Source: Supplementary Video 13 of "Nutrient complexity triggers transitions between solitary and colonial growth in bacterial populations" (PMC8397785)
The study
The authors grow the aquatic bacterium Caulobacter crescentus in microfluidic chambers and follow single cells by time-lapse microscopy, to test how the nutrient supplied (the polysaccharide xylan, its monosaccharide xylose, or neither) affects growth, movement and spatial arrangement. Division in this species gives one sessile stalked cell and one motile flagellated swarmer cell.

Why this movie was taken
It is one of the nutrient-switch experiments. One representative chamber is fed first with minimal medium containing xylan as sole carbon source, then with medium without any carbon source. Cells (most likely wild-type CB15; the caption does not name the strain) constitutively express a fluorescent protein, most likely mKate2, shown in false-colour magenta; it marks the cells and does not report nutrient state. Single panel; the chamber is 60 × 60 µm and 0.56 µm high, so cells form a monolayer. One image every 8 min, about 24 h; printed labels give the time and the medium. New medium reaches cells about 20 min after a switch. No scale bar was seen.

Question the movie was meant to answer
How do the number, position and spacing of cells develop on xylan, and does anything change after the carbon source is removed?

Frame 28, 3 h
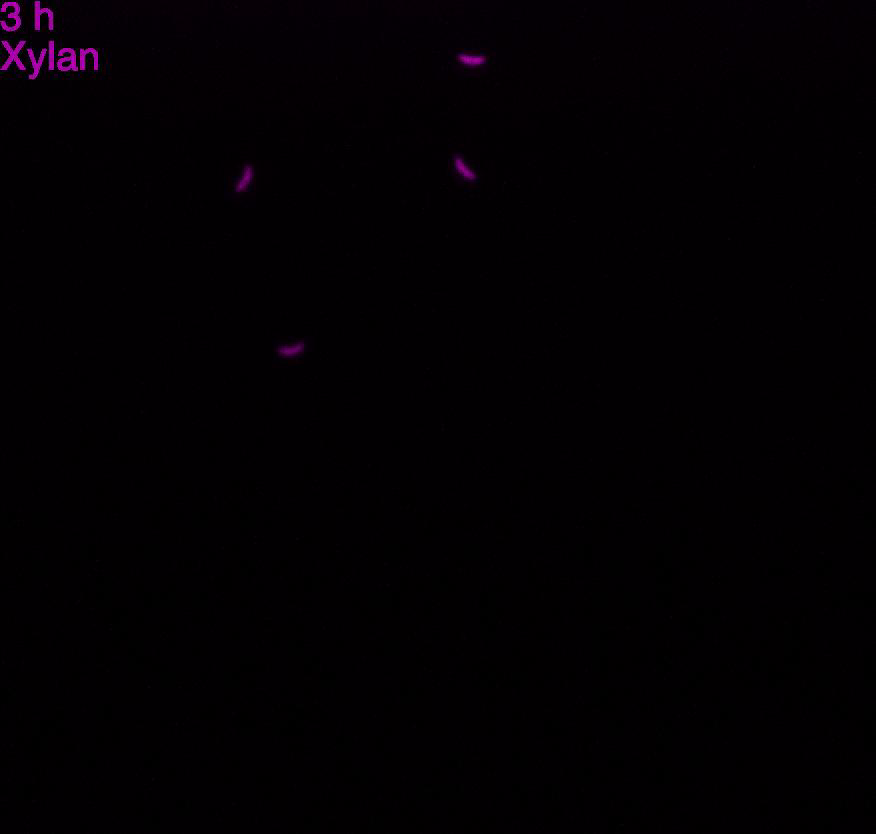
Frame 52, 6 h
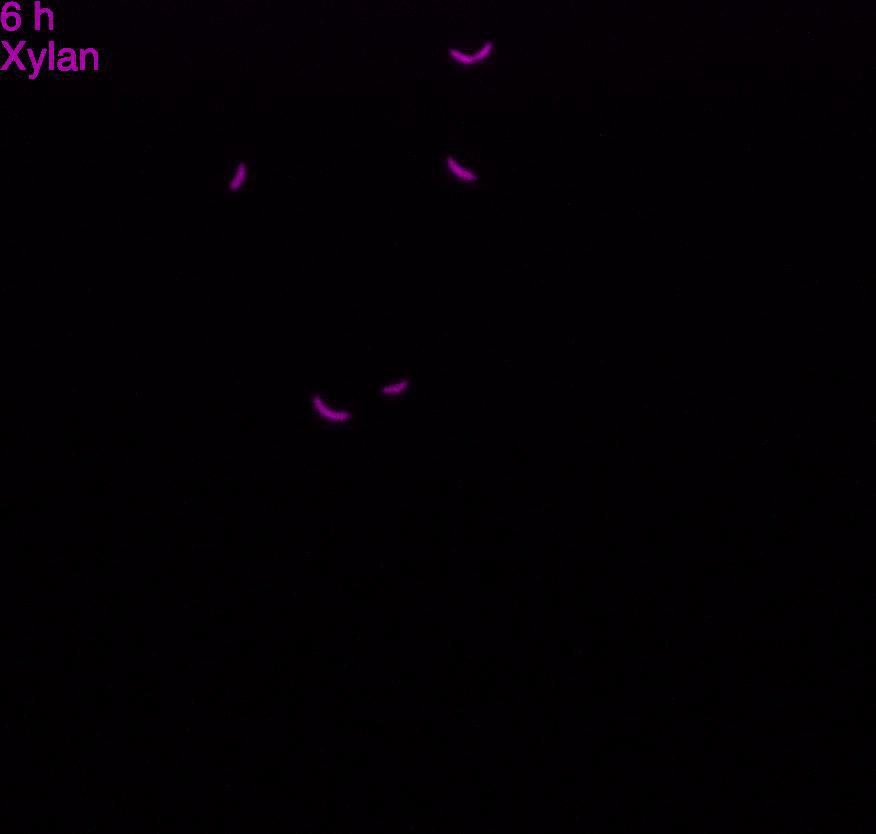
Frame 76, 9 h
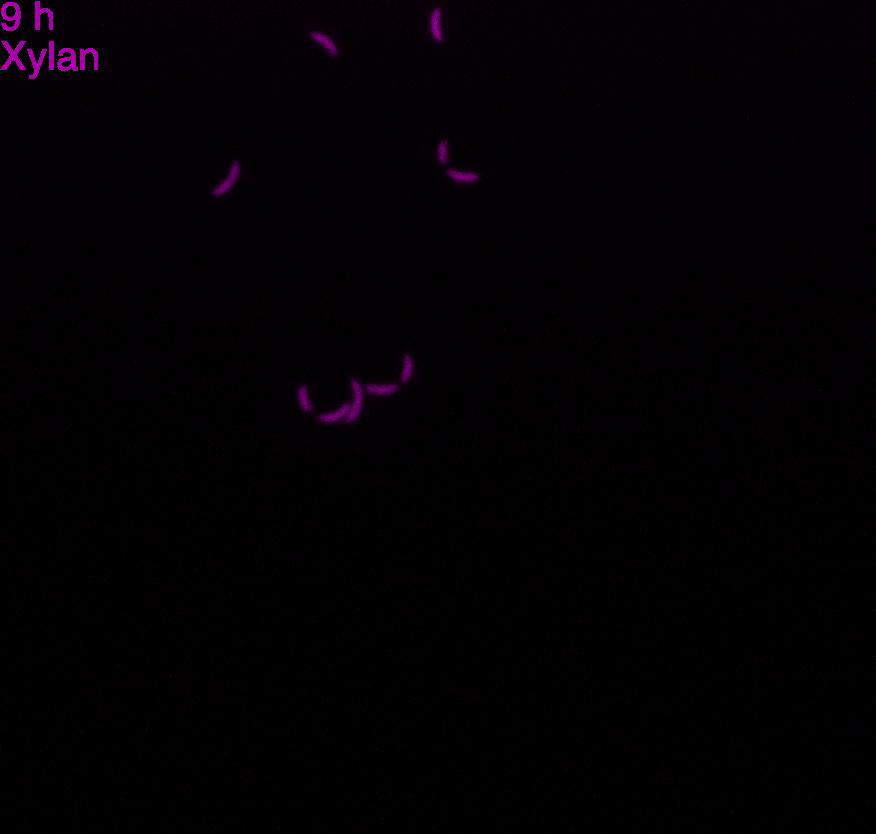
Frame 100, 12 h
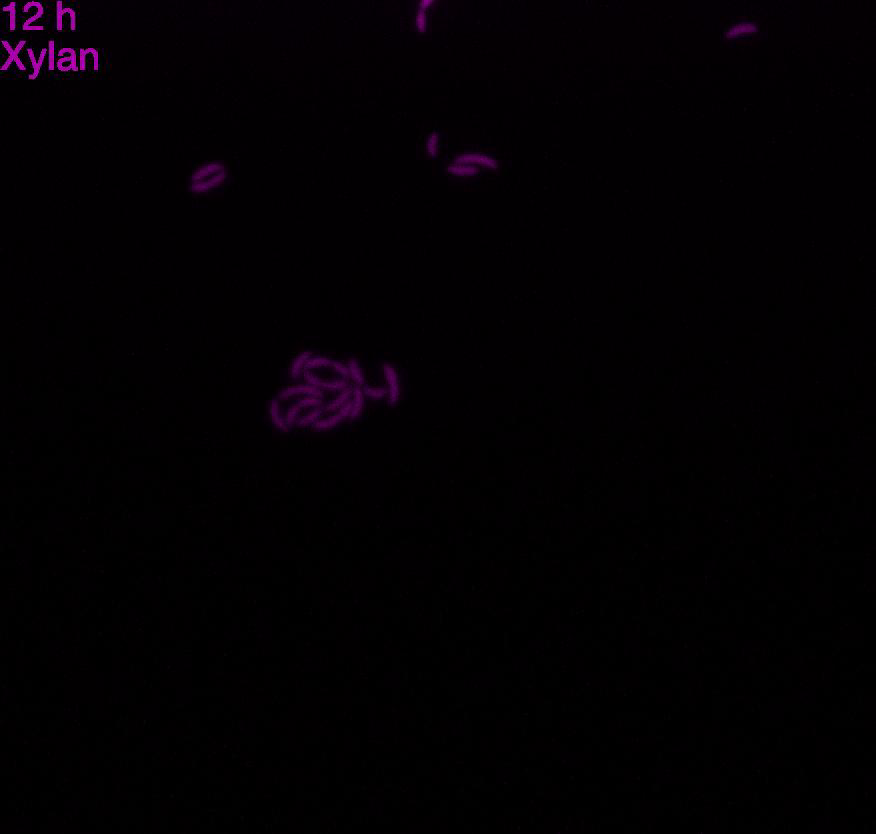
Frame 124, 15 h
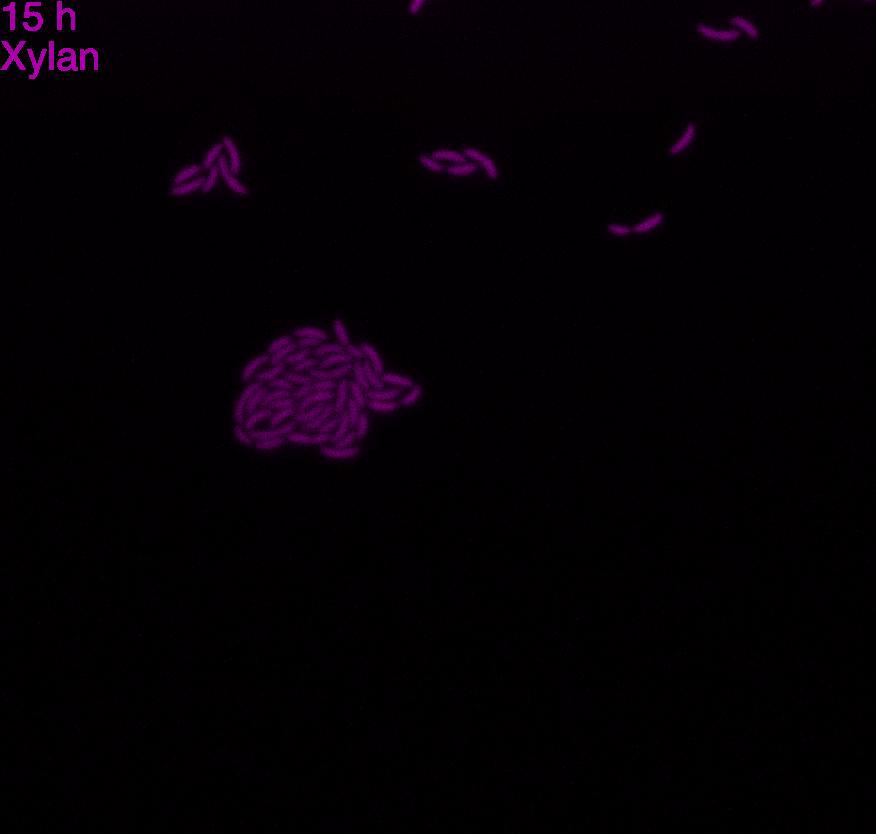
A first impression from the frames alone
Switch from losing to keeping daughters occurs at two separate single-lineage sites at nearly the same time. Frames: the left-hand and middle founder sites each lose daughters repeatedly, then both begin to hold a daughter alongside the mother at about frames 91-102, although each holds only one or two cells. The roamer site began retaining earlier, about frames 60-76. Inference: very local crowding cannot by itself explain the change at the founder sites. A chamber-wide or time-dependent cue is plausible, such as accumulating xylan breakdown products, adaptation to xylan, or conditioning of the surface. Later losses at the middle site show the switch is not absolute.

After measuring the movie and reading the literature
Lone mothers start keeping daughters after hours
On xylan, two isolated mother bacteria each lost four daughters in a row and then, about 12 hours in, kept the fifth within 8 to 16 minutes of each other; but one of those sites then lost its next three, and three other lone sites in the chamber behaved differently, so a synchronised chamber-wide switch is not shown.

First, what is missing: replicate chambers scored blind, single-founder chambers, xylan-preconditioned cells and any chemical or holdfast readout. None can be obtained from these movies, so no cause is established.

Caulobacter mothers stay put while swarmer daughters leave or settle. The paper says that on xylan daughters stay and build clonal colonies. The first reader saw two isolated mothers first lose daughters, then begin to keep them together in time.

Frame-by-frame sheets confirm the core. The left mother lost four of four daughters (23, 47, 68, 82) and kept the next at 92. The middle mother lost four of four (13, 47, 63, 77) and kept the next at 91. Area drops agree. 'Switch' is too strong: the middle site then lost three of three (99, 106, 112) and held daughters steadily only from about 125. The roamer site never lost one before keeping one and began from two settled cells.

Three other lone sites decide against a common clock. Top lost six of six up to 116. A right-hand newcomer lost at 97 and kept at 111. A mid-right newcomer kept its first at 126. Over these five sites, 0 of 12 daughters were kept before frame 88 and 4 of 7 after; the test used 4 of 8, p = 0.014, with a post hoc cut and non-independent events. The two matching mothers divided nearly in phase, and agreement within two frames has a 5-8% chance even before allowing for selection.

Other movies are mixed. In Video 1 an edge cell lost two, kept one and later lost again, while the central founder kept its first. In Video 10 one mother probably kept a daughter at about 50 while another lost hers at 51. In Video 11 a lone cell released three daughters beside hundreds of clustered cells. Two scored xylose mothers lost daughters for 17 h while dividing every 10-12 frames, although small groups also occur on xylose.

The first reader's negative inference holds here: attached neighbours alone do not set fate. A chamber-wide cue is not shown. A time-dependent rise in this one chamber is seen; depth dependence is not supported, because a site as shallow as the top one kept a daughter. Products, adaptation, holdfast regulation and chance remain open. Holdfast as a nutrient-set probability would fit, but is untested.

The paper reports non-dispersal and rising growth, and Fig. 2d shows lineages that branch late. Supplementary Figs 3 and 13 were not viewed. This is a small refinement of known behaviour.

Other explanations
1. Synchronous chamber-wide cue or clock (first reader, strong form): about 7%. For: two first retentions 1-2 frames apart. Against: losses after it at top (101, 116), right (97) and middle (99, 106, 112); Video 10's two mothers differ; Video 11's lone cell loses in a full chamber.
2. Graded diffusible cue from the growing population, such as breakdown products: about 12%. For: the deepest site kept first and cell number rises. Against: the right site is as shallow as top (about 2 and 4 µm from the top edge, if the frame is 60 µm wide) yet keeps at 111; the feeding side is not established in this movie (top only slightly brighter); nothing chemical is measured; xylose goes with dispersal in the paper.
3. Adaptation of each mother after PYE pre-culture, or faster growth: about 15%. For: intervals shorten. Against: xylose mothers divide every 10-12 frames and lose; top speeds up and loses; young sites keep early.
4. Chance alone with a constant low probability: about 10%. Two founders and two newcomers are few; the p value is post hoc.
5. Attached-neighbour count as sole cause: about 3%. Left and middle kept with no attached neighbour; middle lost three with one.
6. Surface conditioning by time alone: about 3%. Xylose mothers lost for 17 h on one spot, but xylan itself was not tested.
7. Geometry (curved daughter swings back antiparallel and is trapped): a likely mode, not a cause of the timing.
8. Imaging or tracking artefact: below 3%.

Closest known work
Nearest: PMC8397785 (source, opened): same system; swarmers stay on xylan, leave on xylose. New here is only the count of daughter fates at five lone sites in one chamber, with early losses before retention.
PMC3900383 (opened, keyword passages): HfiA; holdfast formation is probabilistic and nutrient-set. A possible mechanism; no xylan, no colonies.
PMC9568603 (opened, keyword passages): swarmer stays or leaves according to flagellar activity at separation; no time or nutrient trend.
PMC10119383 (opened, keyword passages): Vibrio on alginate; aggregates can form by non-dispersal after division; other organism.
PMC11493405 (opened, keyword passages): breakdown products drive dispersal in Vibrio, opposite in sign to rival 2.
PMC6581867, PMC6554397: search abstracts only. Povolo et al. 2022, cited in a check, was searched for but not found.

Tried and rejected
Strict synchrony: rejected (middle relapse; top and right sites). Mother's generation number as determinant: rejected (mid-right and Video 1 centre keep their first, right its second, left and middle their fifth). Division speed alone: rejected (xylose). Depth order: proposed, then dropped, because the shallow right site keeps. Locating the mouth by background: suggestive only. NA1000 as control: not scorable. Video 10 already holds clusters and a rosette at its start on xylose, and Video 2 a small ring, so xylose loss is not absolute. The area-drop measure finds losses of lone cells but not once a site holds several, so late fates rest on eye scoring.

